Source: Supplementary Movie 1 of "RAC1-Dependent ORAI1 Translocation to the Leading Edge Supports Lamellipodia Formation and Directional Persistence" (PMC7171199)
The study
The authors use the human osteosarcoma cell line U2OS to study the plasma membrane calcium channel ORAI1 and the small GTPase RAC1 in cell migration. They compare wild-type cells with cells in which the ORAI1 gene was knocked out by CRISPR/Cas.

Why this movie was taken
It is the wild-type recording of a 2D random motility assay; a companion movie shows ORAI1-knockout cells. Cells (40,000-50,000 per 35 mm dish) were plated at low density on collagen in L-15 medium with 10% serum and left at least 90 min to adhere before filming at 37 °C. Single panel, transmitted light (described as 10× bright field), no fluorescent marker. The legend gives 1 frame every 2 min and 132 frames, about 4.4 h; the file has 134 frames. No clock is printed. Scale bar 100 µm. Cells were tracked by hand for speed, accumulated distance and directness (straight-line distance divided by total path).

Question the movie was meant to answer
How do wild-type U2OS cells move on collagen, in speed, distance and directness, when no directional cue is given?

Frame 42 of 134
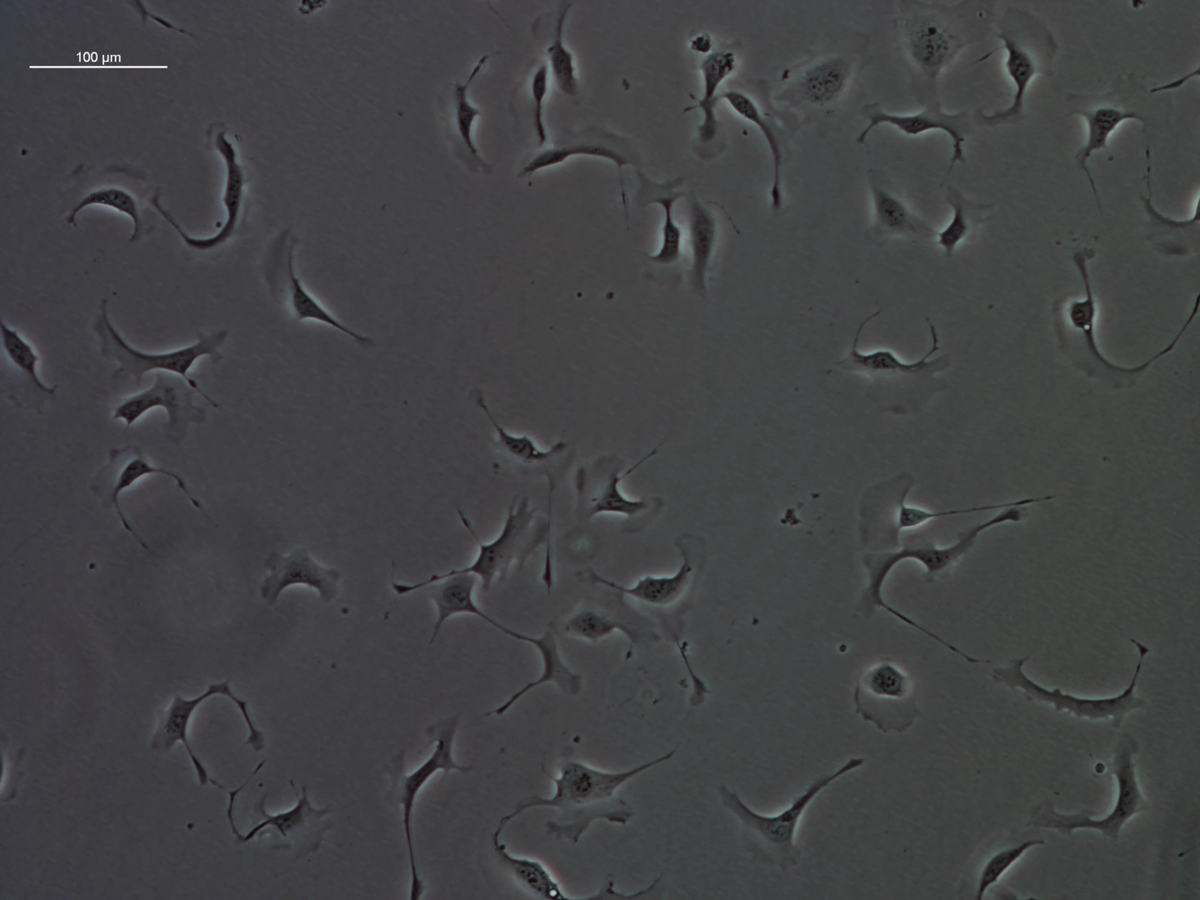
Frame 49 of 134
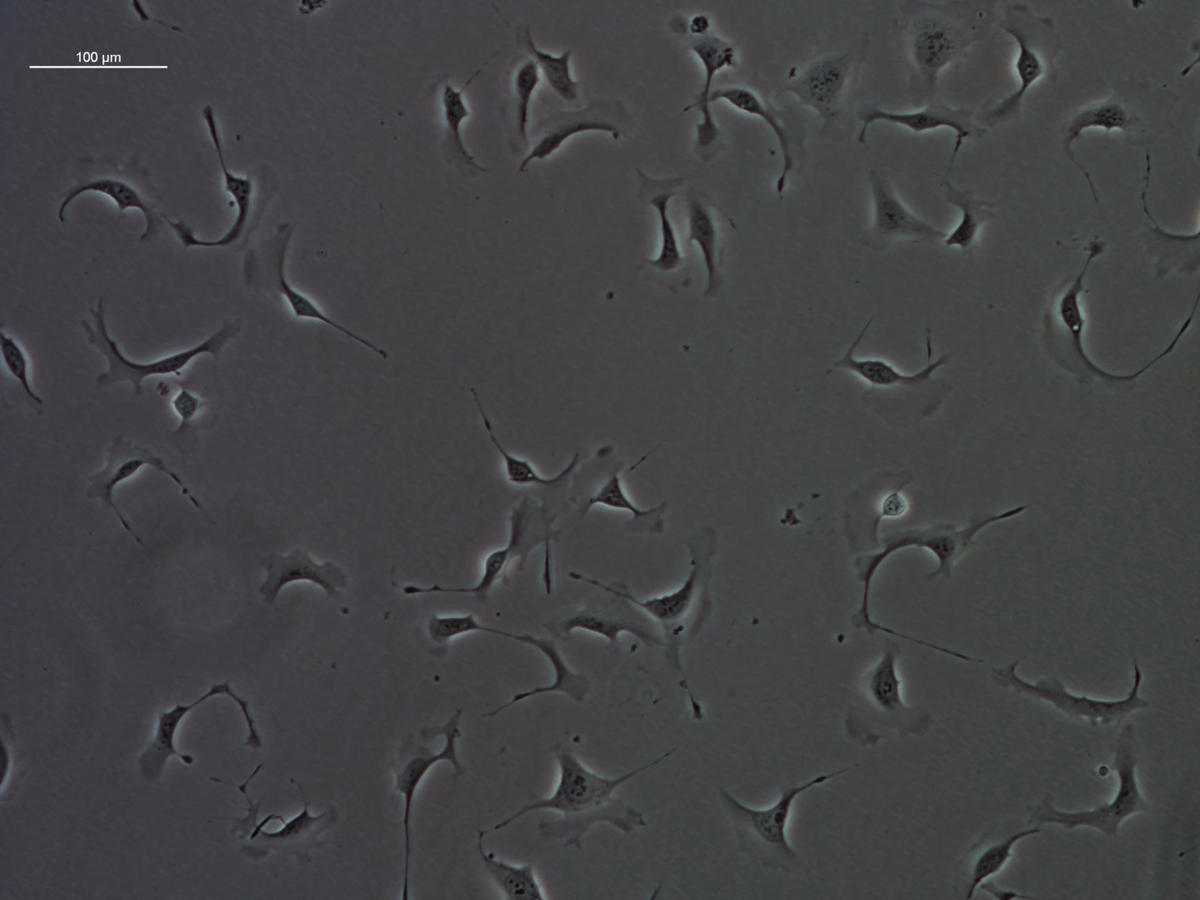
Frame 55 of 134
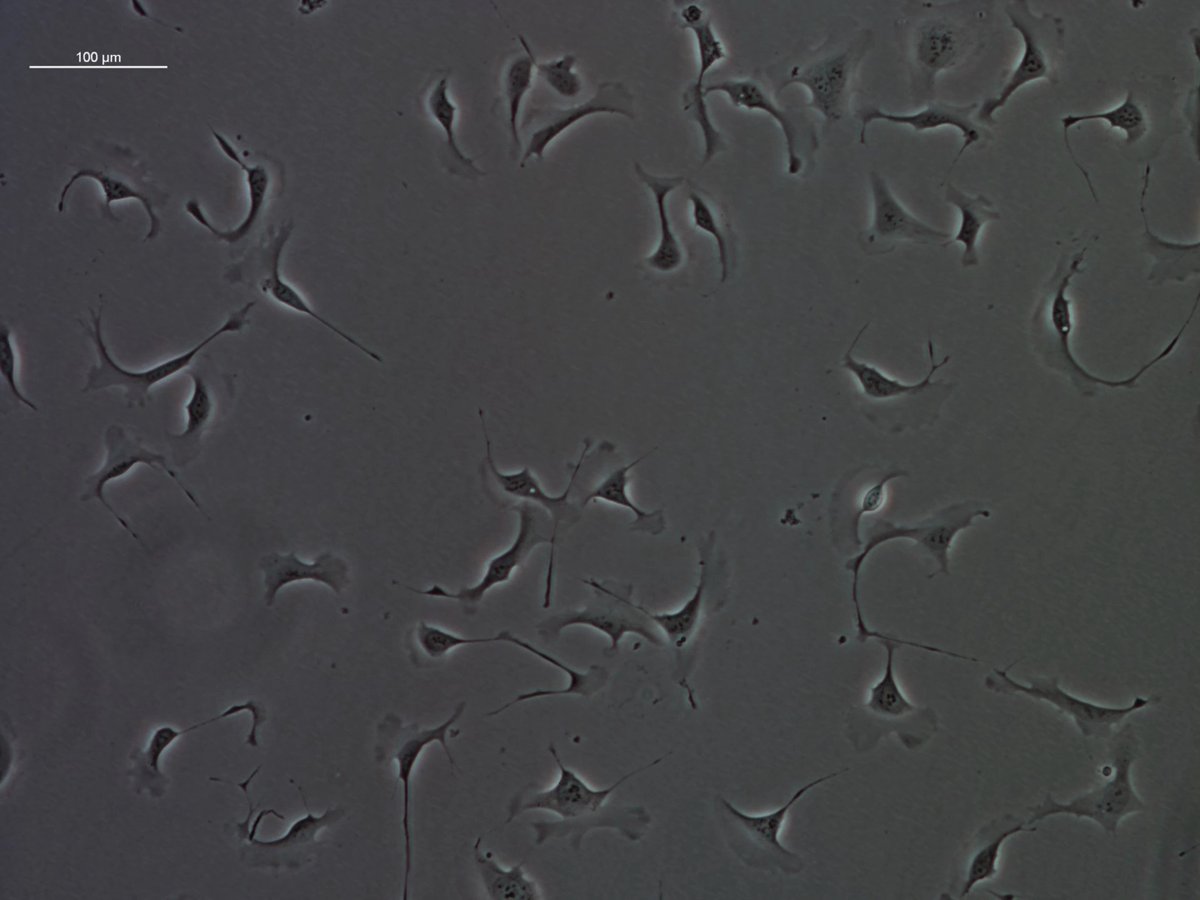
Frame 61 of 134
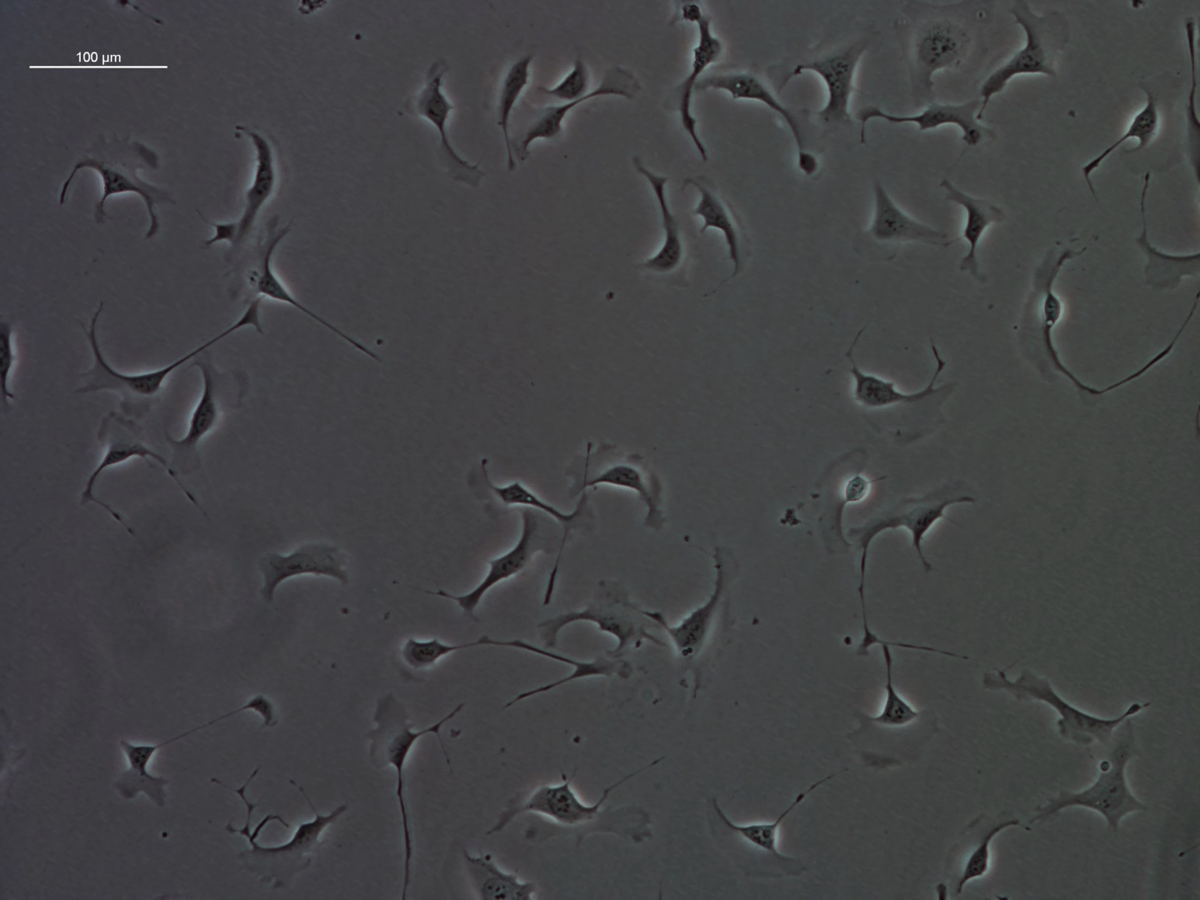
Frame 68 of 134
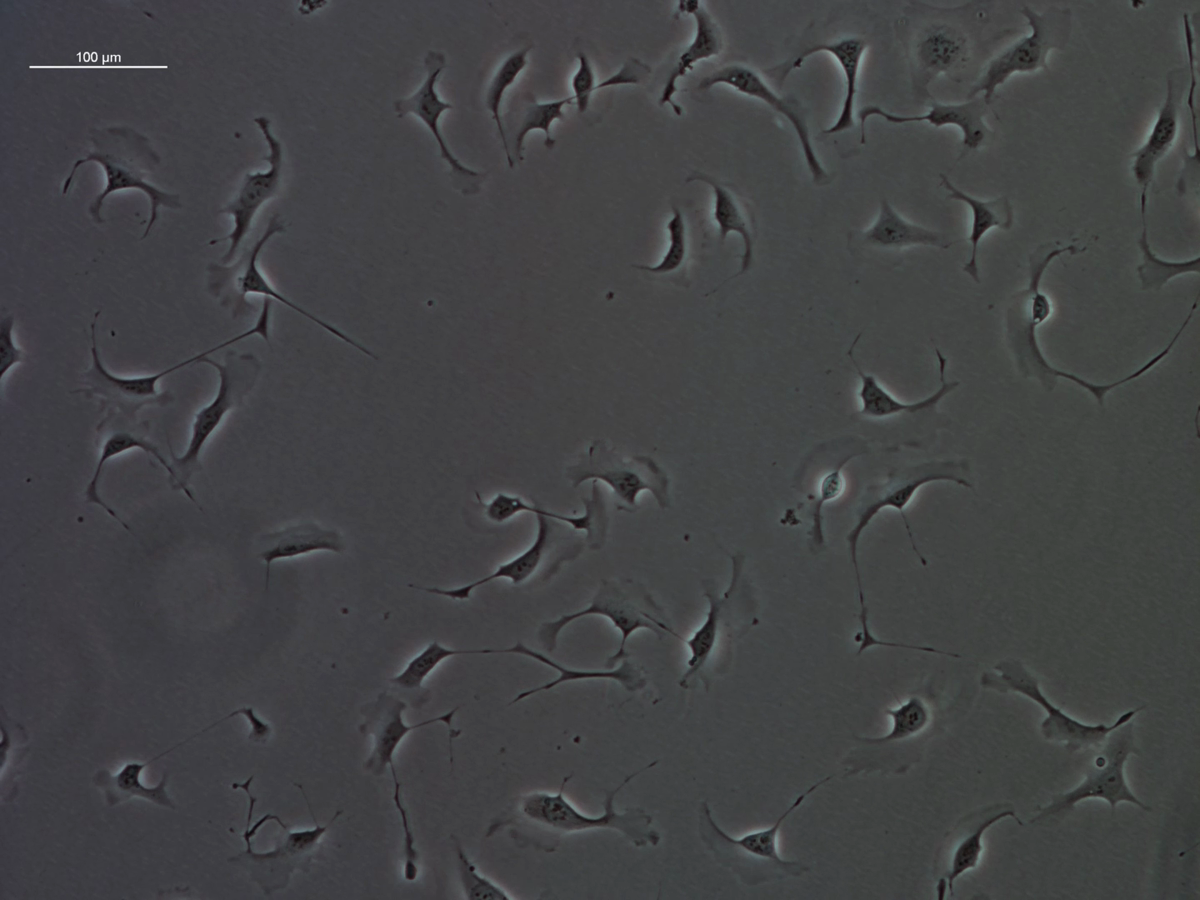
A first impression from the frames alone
A long-lived sheet with no visible nucleus makes its own lamellae and becomes double-ended. Seen: around frame 42 a nucleated cell carries a process ending in a triangular pad. The body then moves toward the lower left, and by about frame 75 the pad is a separate-looking sheet joined to it only by a long thin thread. I see no nucleus in the sheet. From about frame 84 it opens a lamella at its far end, and by frames 105-113 it is an arc of roughly 100 µm with spread margins at both ends. The earlier notes did not single it out. Known: enucleated or naturally shed fragments of several cell types can polarise and crawl. Inference: the pad may be a nearly severed cytoplast, or a second front running on local actin while the nucleus stays far behind. If this is common, tracking nuclei misses part of how these cells explore.

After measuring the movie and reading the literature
Left-behind cell front keeps crawling without visible nucleus
When one bone-cancer cell turned round, the broad front it left behind, with no visible nucleus and joined only by a thin thread, kept crawling outward, was met again by the cell's new front, and was then stretched towards breaking.

First, what could not be tested: there is no nuclear stain and no photobleaching, so absence of a nucleus and open cytoplasm in the thread are inferences. The intensity-based granule test failed to tell body from sheet.

The structure is real, but its history differs from the note. In frames 1-25 the cell is an ordinary crescent with its broad front facing right. From about frame 27 the nucleus moves off on the other side and the old front stays behind as a triangular sheet with its own lamella. By frames 51-60 they are more than 100 um apart; at 66-108 a thread about 1.8 um wide, near the resolution limit, joins them, in places only a few grey levels above background. No nucleus is visible in the sheet. Its dark core averages 7.3 um against 12.4 um for the body, but ranges overlap and order reverses in frame 114.

In this one cell the sheet is not passive: its tip advances about 1 um/min over frames 92-134 while the nucleus makes little net progress.

The claim that the sheet becomes double-ended by frames 105-113 fails. The lower-left fan is the nucleated cell's new front, growing along the thread from frame 92 until it meets the sheet. Later the sheet is stretched again and by frame 134 its far piece hangs on at most a faint link.

I followed five such sheets or processes, chosen by eye, four here and one in the Movie 3 file, whose condition is not stated. Three of five clearly protruded on their own and three of five were joined again by their cell; only two did both (target and lower left). The upper-centre sheet and the rod-like tail were not rejoined in view, and the Movie 3 triangle was mostly quiet before it was drawn in. So reversibility occurs, but its frequency is unknown.

The simplest account is one cell whose old front survives a polarity reversal, still joined by cytoplasm (0.75). A sealed cytoplast later contacted or re-fused is the main rival (0.18).

In the text passages and the two main figures of this assay, the paper does not report it; supplementary figure pages were not opened. That cytoplasm without a nucleus can crawl is well established, as are related splits in a model and in worms. What may be new is only the pinch-then-rejoin sequence in untreated-looking U2OS cells. In this cell, tracking the nucleus alone would miss the far front's outward travel.

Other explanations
Sealed cytoplast on a collapsed strand, later contacted or re-fused: FOR, thread at the resolution limit and very faint in places; AGAINST, no break seen and the thread re-thickens. 0.18; needs photobleaching. 
Separate nucleated cell mistaken for a pad: FOR, crowding, overlapping core widths, granule score no help; AGAINST, followed back to one cell with no arrival. 0.04. 
Passive retracting tail: FOR, the rod and MOESM3 cases look mostly passive; AGAINST for the target, changing lamellae and outward advance. 0.03. 
Splice or drift: excluded.

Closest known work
Nearest opened: PMC5206284, keratocyte lamellipodial fragments without cell body or microtubules stand still or crawl; same: protrusion without a nucleus; differs: fully detached, drug-induced, fish cells. PMC7500557 (opened): cites Graham 2018 and Goldman 1973 that enucleated cells polarise and migrate in 1D/2D; differs: artificially enucleated. PMC10723291 (opened): enucleate patch of the worm distal tip cell under reduced Rac can lead a gonad branch; differs: mutant, in vivo, non-protrusive. PMC2645504 (opened): model of cytofission by several leading edges; differs: not mammalian cells. Abstracts only: PMC4552846, PMC5305267. From memory, untested: Houk 2012, tethered neutrophil fronts (PMC3308728 not readable). Left as new at most: the spontaneous pinch-then-rejoin sequence in U2OS cells.

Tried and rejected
Granule score as nucleus detector: failed, high in thin necks. Automatic areas and the connectivity flag: rejected, break pale and thin parts. Thread widths at 114/118: crossing process. Early tip positions: debris. 'Double-ended sheet' at 105-113: second margin is the nucleated cell's. Full severance at 134: not claimed. Comparing tip speed (~1.0) with the paper's mean cell speed (~0.64 um/min): not a fair test, a tip in one window against whole-cell tracks. A count of all pads: not done; others glimpsed at frames 84 and 110 were not followed.

